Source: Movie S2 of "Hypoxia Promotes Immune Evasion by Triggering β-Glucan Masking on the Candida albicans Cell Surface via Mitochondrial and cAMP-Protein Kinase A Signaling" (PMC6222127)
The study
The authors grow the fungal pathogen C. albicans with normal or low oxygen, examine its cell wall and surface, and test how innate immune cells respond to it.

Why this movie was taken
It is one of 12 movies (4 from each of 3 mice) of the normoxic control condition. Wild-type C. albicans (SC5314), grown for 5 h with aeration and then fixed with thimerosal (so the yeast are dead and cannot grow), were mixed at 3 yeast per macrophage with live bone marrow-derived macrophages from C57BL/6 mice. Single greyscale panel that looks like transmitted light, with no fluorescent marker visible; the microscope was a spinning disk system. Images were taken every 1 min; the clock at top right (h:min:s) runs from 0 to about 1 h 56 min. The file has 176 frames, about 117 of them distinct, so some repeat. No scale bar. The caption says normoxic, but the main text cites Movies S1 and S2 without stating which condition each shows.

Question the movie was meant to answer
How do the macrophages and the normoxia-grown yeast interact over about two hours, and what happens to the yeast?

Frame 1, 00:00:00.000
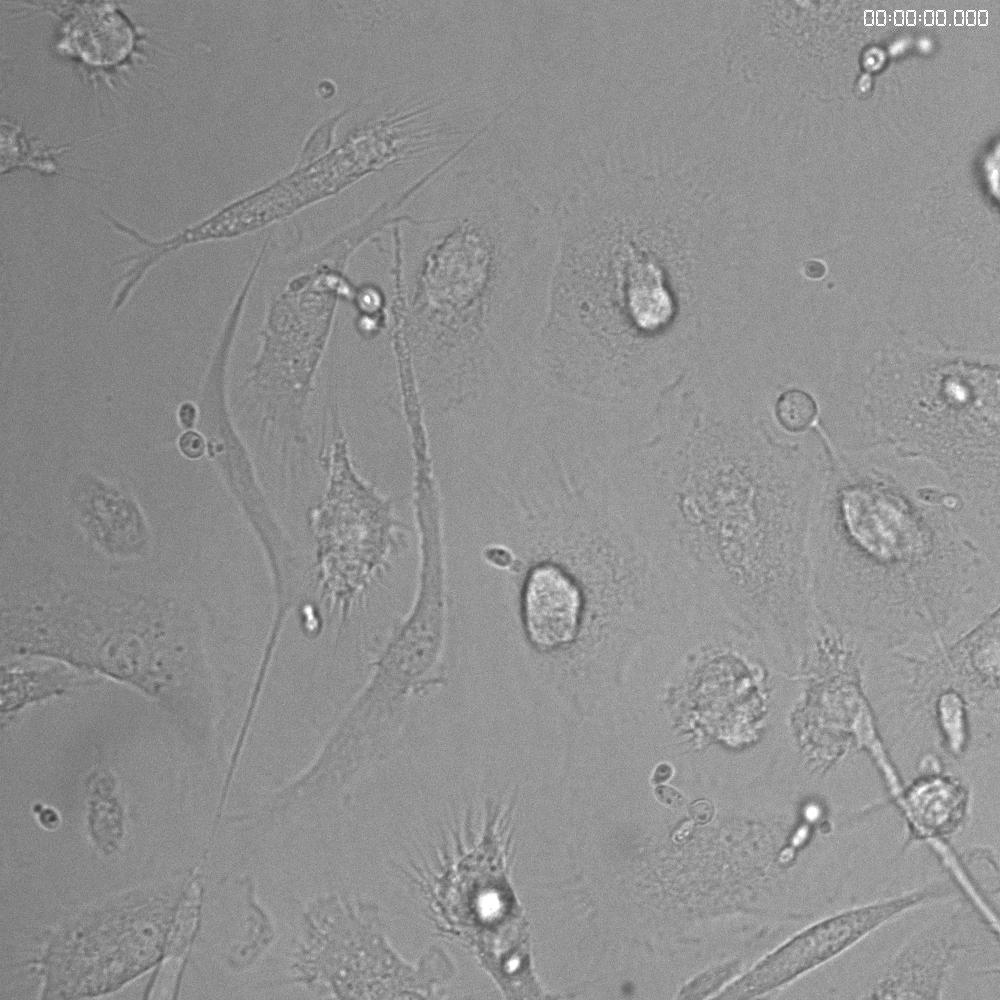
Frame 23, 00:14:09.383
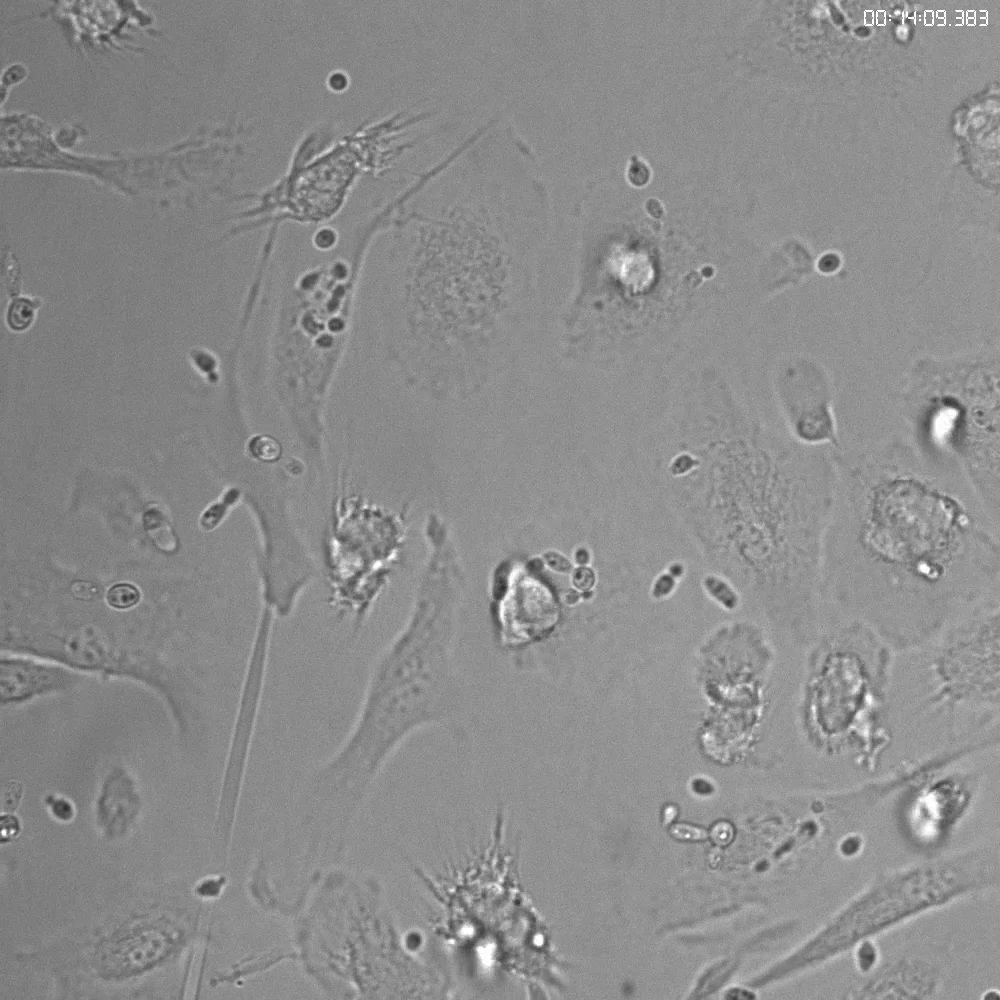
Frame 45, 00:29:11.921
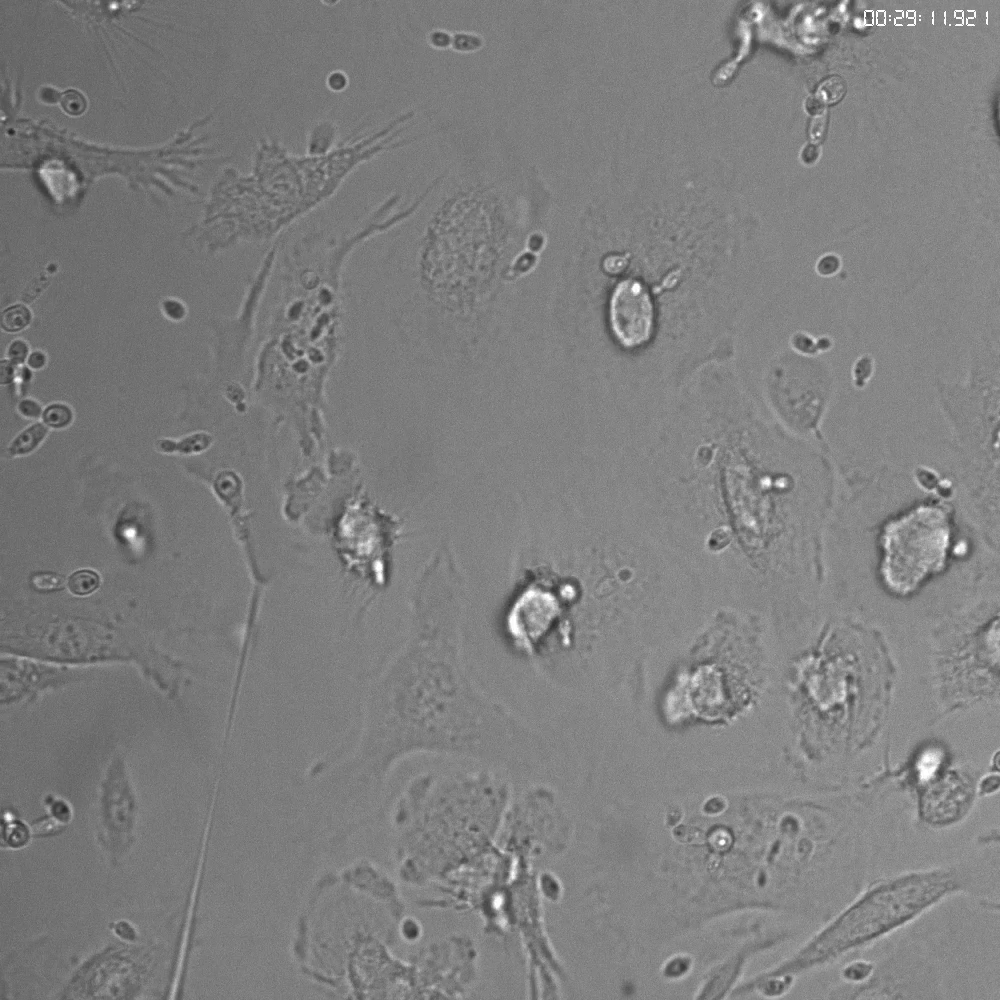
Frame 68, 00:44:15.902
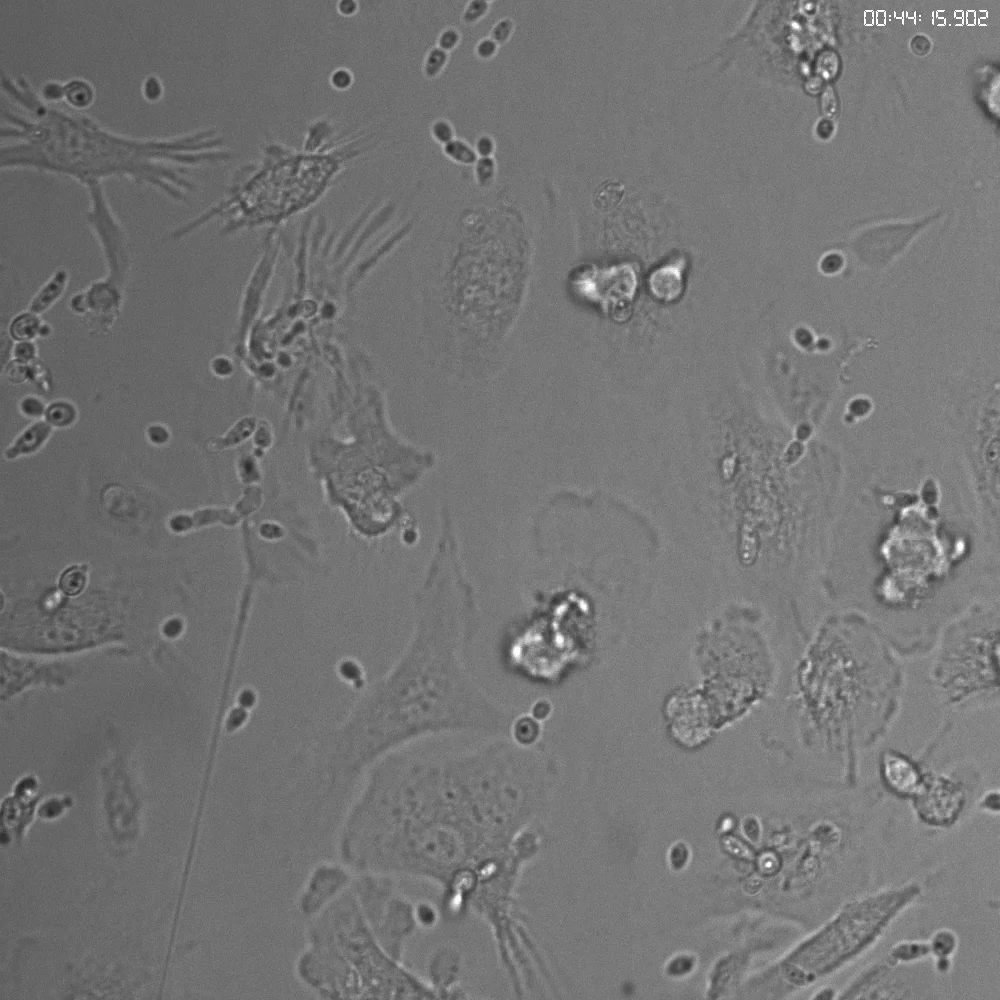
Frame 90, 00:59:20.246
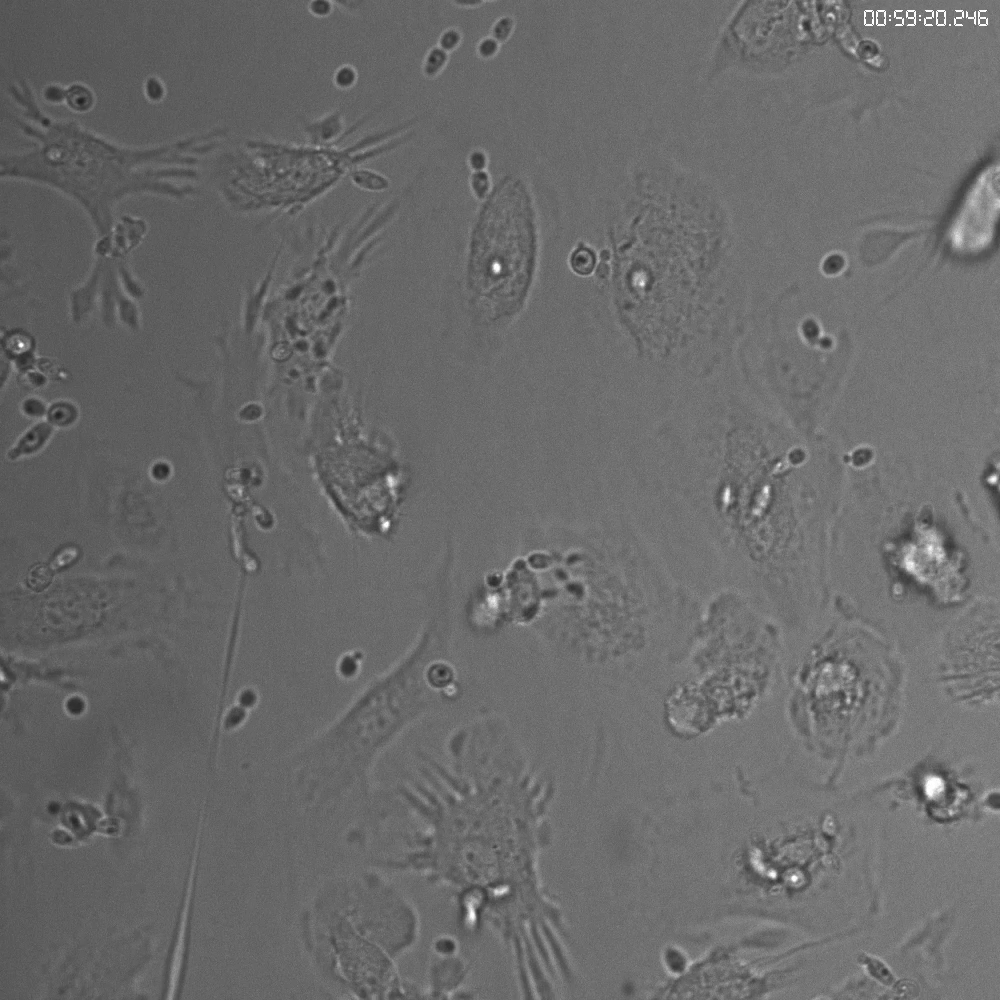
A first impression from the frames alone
The kite-shaped cell that ignores its yeast may be a small cell fragment, not a full macrophage. At frame 1 this body is a small smooth sphere joined by a thin tether to a neighbouring macrophage. It becomes drop-shaped by about frame 16 and a thin, smooth kite by frame 45, and no clear nucleus or granular cytoplasm is visible. It spreads and stays attached, yet its yeast pair stays dark, rimmed and nearly still to the end. A cytoplast-like fragment could keep enough actin and adhesion to spread but lack what is needed for phagocytosis. That would change the notes' reading of poor uptake from variation between macrophages to a different kind of object. A small, thinly spread living cell remains possible.

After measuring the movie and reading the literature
A small tethered body spreads but ignores yeast
One small round body on a thread spreads into a thin kite beside macrophages and leaves a touching yeast pair uneaten; without a nuclear stain the movie cannot say whether it is a piece of a macrophage or a small whole cell.

The test that would settle this, a nuclear stain, cannot be run on a transmitted-light movie, and the texture substitute failed: values for the kite (18.8-37.1) overlap those for nuclear regions (23.5-57.1) and background (7.8-28.2).

The first reader's description nevertheless holds, for one body. At the start of Movie S2 a smooth sphere about 42 pixels wide hangs on a thin thread running to the edge of a macrophage. Over half an hour it puts out a flat lobe, becomes a drop and then a thin kite with a tail. A dark granule inside it was tracked from frame 8 to the end, so sphere and kite are one object. Its area grows from about 1,900 to about 6,000 square pixels.

A budded yeast pair reaches its margin by frame 50 and stays within about 14 pixels, dark and haloed. It turns by about 60 degrees; one usable free pair had a 45-degree range, so the turning says little. The sheet spreads around the pair without visibly closing over it.

Is it a fragment? No rimmed nucleus appears in five registered averages, but a nucleus-sized cluster of dark spots lies in the lower third, and two of five control regions show little more. The thread's contrast is uneven and its break could not be timed.

Sister movie S3, with hypoxic yeast, has one comparable body: a small granular knob whose thread to a macrophage parts between frames 14 and 17. The macrophage keeps a visible nucleus; none is clear in the knob. The knob goes on spreading and ruffling and repeatedly holds yeast. A bright spot over it (2.6-2.8 in four of five sampled frames) suggests a lifted or repositioned yeast; it was not traced to one yeast and engulfment was not shown. The knob is more granular than the kite and may be a different kind of object.

So one of one comparable body engages yeast, which speaks against, without refuting, the idea that fragments cannot. Neutrophil cytoplasts are also reported to take up bacteria (preprint). Slight contact or ordinary variation could explain the ignored pair; roughly a third of normoxic macrophages had eaten nothing at two hours.

The parts of the source paper read, and Fig 9, do not mention such bodies. Surgically made anucleate leukocyte pieces are known. My estimate is 50% fragment, 42% small nucleated cell, the rest a lobe still joined to its neighbour or an error. Cause and mechanism are untested. A live nuclear dye, with imaging begun before yeast are added, would decide it.

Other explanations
1. Small, thinly spread nucleated cell (about 42%). FOR: dark spots in the lower third could belong to a flattened nucleus; 2 of 5 control regions look similar; lower texture overlaps nuclei; size fits a small leukocyte (inference). AGAINST: no rim or oval in 5 averages.
2. Lobe still joined to the neighbouring macrophage (about 7%). FOR: tail stub remains, no break timed. AGAINST: thread looks fainter later and the neighbour changes shape separately, by eye.
3. Two different objects or a display artefact (about 1%): opposed by granule tracking and consecutive frames.
4. For the missing uptake: slight contact, a yeast stuck to glass, or ordinary variation. FOR: the pair sits at the margin, and roughly a third of macrophages in normoxic movies had eaten nothing at 2 h (read from Fig 9A). One body and one pair cannot separate these from a fragment defect.

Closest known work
Nearest opened: PMC4552846 (passages): human leukocytes cut in two; anucleate pieces survive and bleb, nucleate pieces keep lamellipodia. Same: living leukocyte pieces. Differs: surgical, no yeast; the kite spreads a smooth sheet instead of blebbing, which if anything counts against it being such a piece.
PMC13105093 (opened, passages; preprint): mouse neutrophil cytoplasts phagocytose and kill Pseudomonas much as whole neutrophils do. Differs: neutrophils, bacteria; argues against loss of uptake in fragments.
PMC3305454 (opened, passages): minute-by-minute macrophage-Candida videos; fragments not mentioned in the passages read.
Not opened: PMC13419584 (motile neutrophil cytoplasts, preprint); PMC7500557 (enucleated cells; polarization and migration possible); PMC11473597 (migrasomes, microscale vesicles).
Left as new, if real: untreated macrophages parting from a small viable body (1 event) in a Candida assay. No such report was found in 9 searches of titles and abstracts, which would miss older work outside PubMed Central.

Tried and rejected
Texture as a nucleus test: kite 18.8-37.1, nuclear regions 23.5-57.1, background 7.8-28.2; overlapping, so it fails. Automatic outline at f65 and f83 leaked onto yeast. Tether contrast: uneven, blank corridor contaminated, no break time. Free-pair rotation: three controls tried, two mixed up neighbouring yeast (343 and 1,077 degree ranges), one usable (45 degrees). Whole-frame drift by phase correlation jumped by up to 44 px and was not used. S1 beaded process and lobed cells looked like parts of larger cells. Not run: close inspection of S4, and a full census of small bodies.

